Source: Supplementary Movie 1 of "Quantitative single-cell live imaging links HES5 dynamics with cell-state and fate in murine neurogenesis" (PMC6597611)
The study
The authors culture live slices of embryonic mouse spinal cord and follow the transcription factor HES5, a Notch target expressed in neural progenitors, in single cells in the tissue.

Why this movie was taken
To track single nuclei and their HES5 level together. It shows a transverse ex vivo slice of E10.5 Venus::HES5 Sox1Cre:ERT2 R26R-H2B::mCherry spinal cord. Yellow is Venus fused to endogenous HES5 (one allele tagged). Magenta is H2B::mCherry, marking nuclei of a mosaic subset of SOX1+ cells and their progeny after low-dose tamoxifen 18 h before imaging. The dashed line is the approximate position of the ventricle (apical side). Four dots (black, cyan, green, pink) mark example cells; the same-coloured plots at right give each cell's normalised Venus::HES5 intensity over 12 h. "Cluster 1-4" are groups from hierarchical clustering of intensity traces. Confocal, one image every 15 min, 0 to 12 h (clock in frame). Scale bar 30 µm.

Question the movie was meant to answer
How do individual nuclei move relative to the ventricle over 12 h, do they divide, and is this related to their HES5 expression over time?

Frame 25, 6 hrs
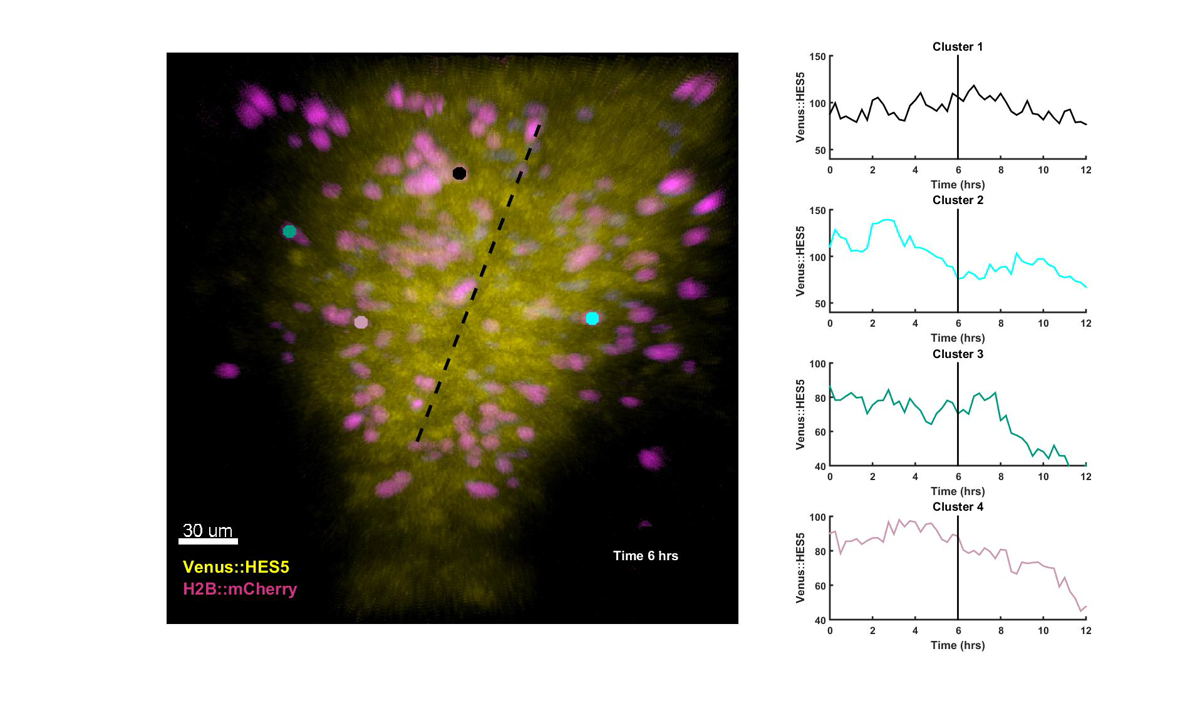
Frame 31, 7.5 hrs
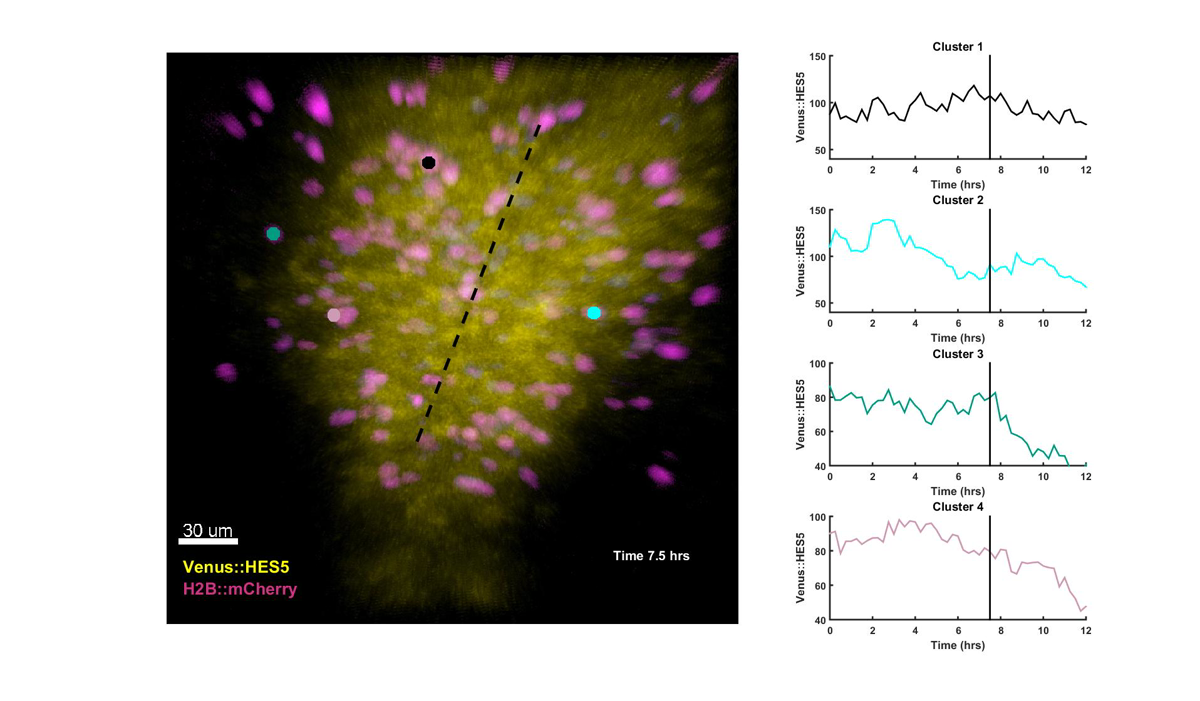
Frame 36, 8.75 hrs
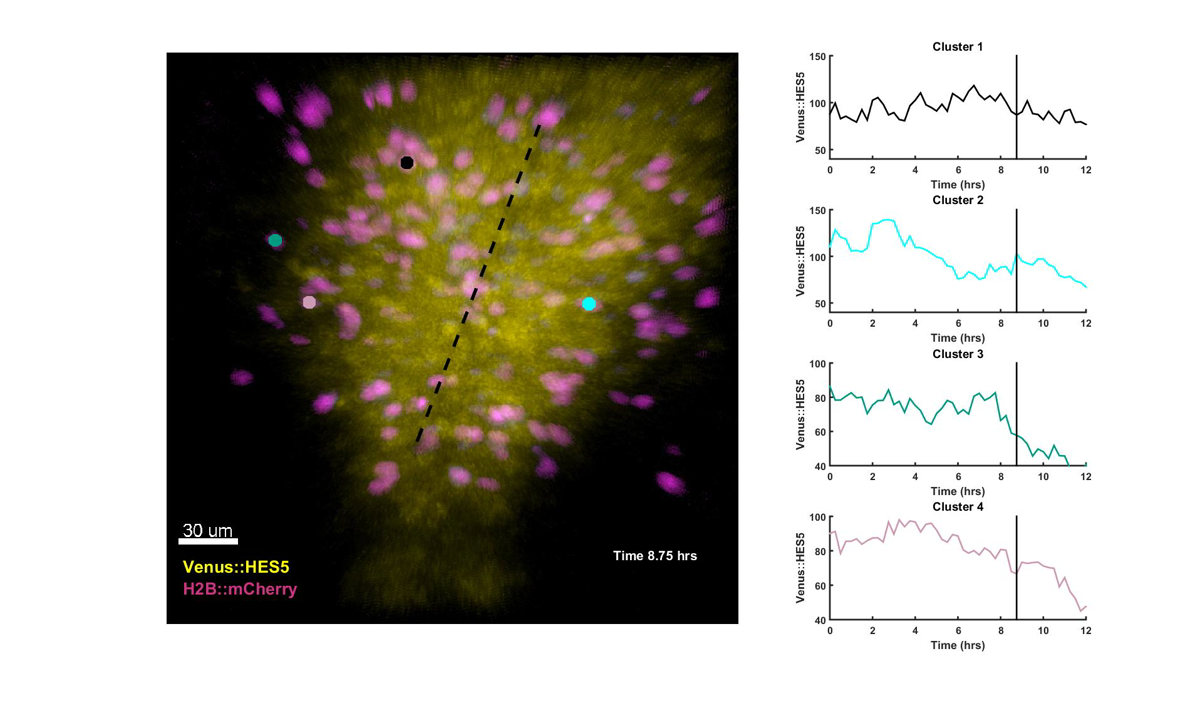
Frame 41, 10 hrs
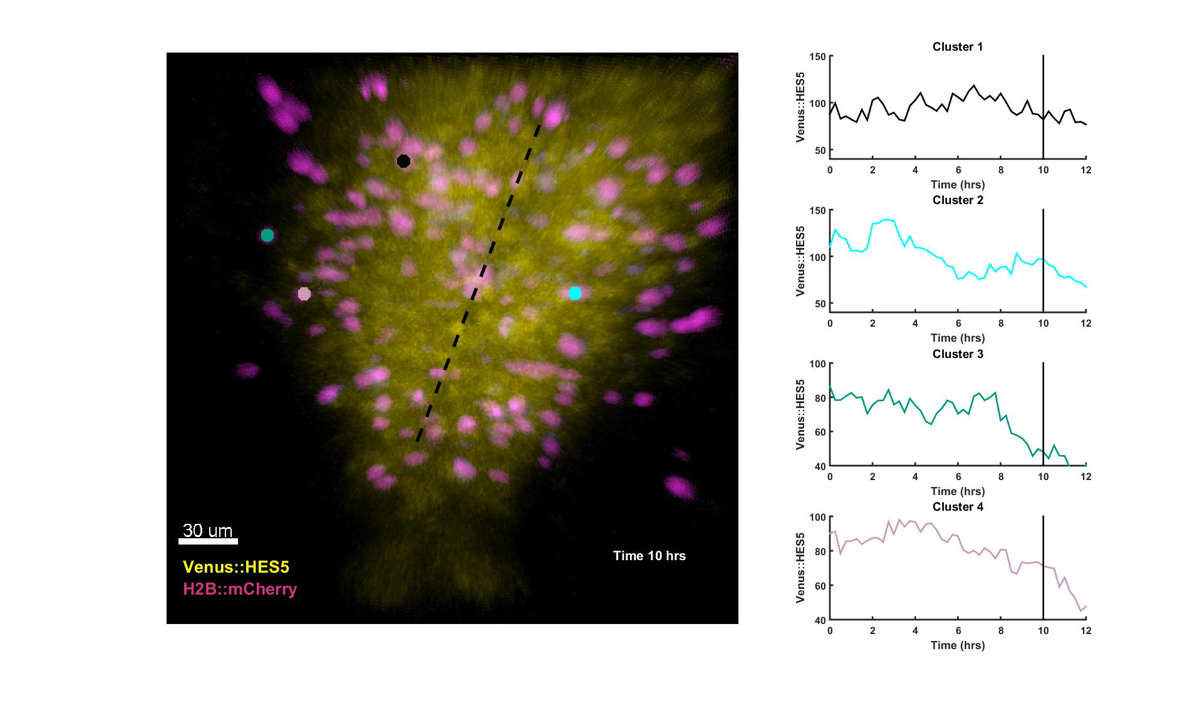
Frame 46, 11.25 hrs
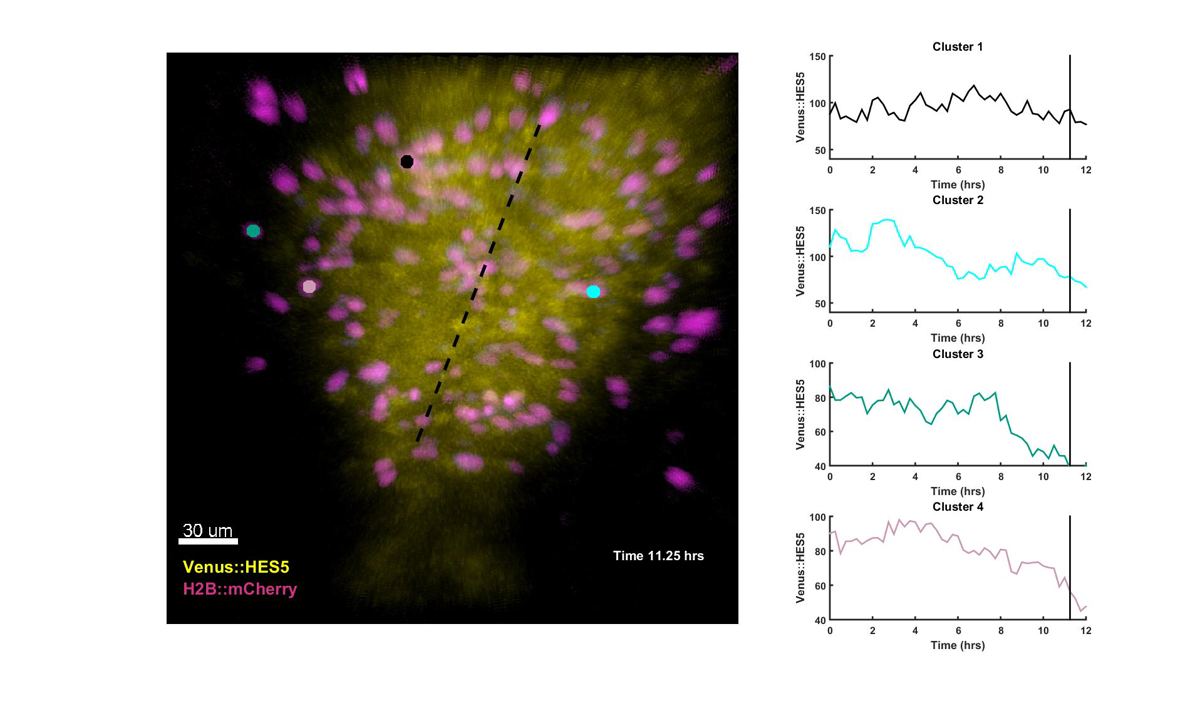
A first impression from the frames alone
Three cells on one side lose HES5 together while the cell opposite gains it. Between about 7.75 and 8.75 h, plotted HES5 falls in all three followed cells on one side (Cluster 1 about 107 to 87, Cluster 3 about 83 to 58, Cluster 4 about 80 to 66). The opposite Cluster 2 cell rises to about 103. Over the same interval the Cluster 1 and 4 nuclei step basally. The notes treat the cells as fluctuating independently, and this is the one episode that looks shared by side. Inference: cells along one wall may be coordinated through Notch signalling or a tissue-level cue. A focus tilt or z shift that dims one side is an equally good explanation. Four chosen cells cannot separate these, and the match may be chance.

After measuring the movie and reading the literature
One-sided HES5 drop is probably chance
Three example cells on one side of a spinal cord slice did lose HES5 in the same hour while one opposite gained it, but the other nuclei on that side showed at most a weak shared change, too small and too dependent on the time window to support side-wide coordination.

Neural progenitor nuclei travel to and from the ventricle, and HES5 declines as cells leave to become neurons. The finding is that three example cells on one wall lost HES5 together between 7.75 and 8.75 h while one opposite gained it, perhaps through Notch.

The curves show this in 4 of 4 cells: C1 102 to 87, C3 81 to 58, C4 76 to 67, C2 84 to 102. The question is whether the whole wall changed.

The evidence against my reading comes first. Of the unmarked nuclei I could follow, 7 of 35 on the left rose in Venus against 15 of 33 on the right (p=0.038), the most one-sided of 43 overlapping windows. A 0.75 h window with single-frame ends gives p=0.002, but 1.25 h gives p=1.0 and three-frame averaging gives p=0.22-0.35. The window was chosen because it looked unusual, so these p values are too generous.

Other measures are weaker. The median change was -0.054 left and -0.008 right (p=0.17), and clear falls occurred in 11 of 35 left and 8 of 33 right nuclei. A shared 10% fall would be detected in 93% of trials but 5% in only 39%. So the large plotted falls were not shared by the followed nuclei as a group, while a weak shared fall remains possible. Among nuclei with steady mCherry the side difference disappears, which leaves focus open; z cannot be measured in this projection.

C1 and C4 moved basally and C2 apically, but HES5 follows distance significantly in only one of the four, C2. C3, the largest fall, did not step basally and lies 2.5 SD below the movement expectation. Movement may contribute; it is not a full explanation. Shifting the four curves gives p=0.039 for this exact pattern over all lags, 0.19 if any cell may be the odd one out.

The paper's Fig 3a merges the two sides, and Supplementary Fig 7 shows individual dips in all clusters. In review the authors deferred neighbour coordination. The nearest paper opened, PMC8144840, finds local microclusters, with HES5 levels negatively correlated beyond 50 um. Movie 2 could not test repetition.

Seen: the four curves, the movements, a weak window-dependent side difference in one slice. Untested: Notch, focus in z, other slices. Verdict: the observation is right; side-wide coordination is not supported; low interest.

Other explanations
1. Weak side-wide or regional fall, cause unknown, about 12%. For: riser counts and sign; dorsal and ventral left nuclei both lower than right. Against: window-dependent, window chosen after seeing it, a median shift under 5%, and 11 of 35 against 8 of 33 large falls.
2. Large side-wide coordination by Notch or a tissue cue, about 2%. Against: shared falls of 10% would very probably be seen. Notch itself is untested in this movie.
3. Optics or focus, about 7%. For: restricted to nuclei with flat mCherry, the difference disappears (left -0.042, right -0.061; risers 5 of 24 and 7 of 20, p=0.33), and change in Venus goes with mCherry (Spearman 0.34). In the paper's experiment 3 one time row near 9 h looks dark across most cells (Supp Fig 4a), so shared imaging dips may occur (my reading). Against: no left mCherry loss.
4. Tracking error for C2's step, about 3%. Against: enlarged frames show the marked nucleus moving and local yellow rising 92 to 114 to 123.
5. Local group coordination, about 1%: same-side pairs under 20 um correlate -0.03 and 20-40 um +0.07; mosaic labels limit this.

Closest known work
Nearest opened: PMC8144840 (Biga 2021; passages): same reporter and tissue; microclusters of 4-6 cells with positively correlated HES5 and local in-phase dynamics; level correlations positive below 40-50 um, negative beyond 50 um. Same: shared HES5 behaviour among cells. Differs: local groups, not one wall; left and right treated as repeats, with no side-against-side test in the passages read. What would be left as new is a wall-wide fall, which is not supported here.
PMC6597611 (source; opened): HES5 falls as cells move basally; sides not compared in what I read.
PMC9399705 and PMC11789279 (search abstracts only): models of microcluster switching; protrusions extending contact.
One search for left-right Notch/Hes5 coordination showed no such report among titles and openings.

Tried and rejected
First trace extraction was contaminated by axis ticks (redone); its shift test returned NaN and was rerun without C3's off-axis points. My first claim that movement explains three of four cells did not survive a per-cell test: 1 of 4 is significant. Side averages: left tissue 99.8 to 97.5, right 106.1 to 106.4; outer left nuclei about -6%, outer right slightly up: these agree in sign with a side effect but mix nuclei entering and leaving. Position-adjusted left-right residual was 2nd lowest of 43; with mCherry also included 11th of 43. Same-side residual pairs correlated -0.03 to +0.02, opposite-side -0.04 to 0.00 in spaced windows. Pairwise correlations of plotted changes ran from -0.20 to 0.42.

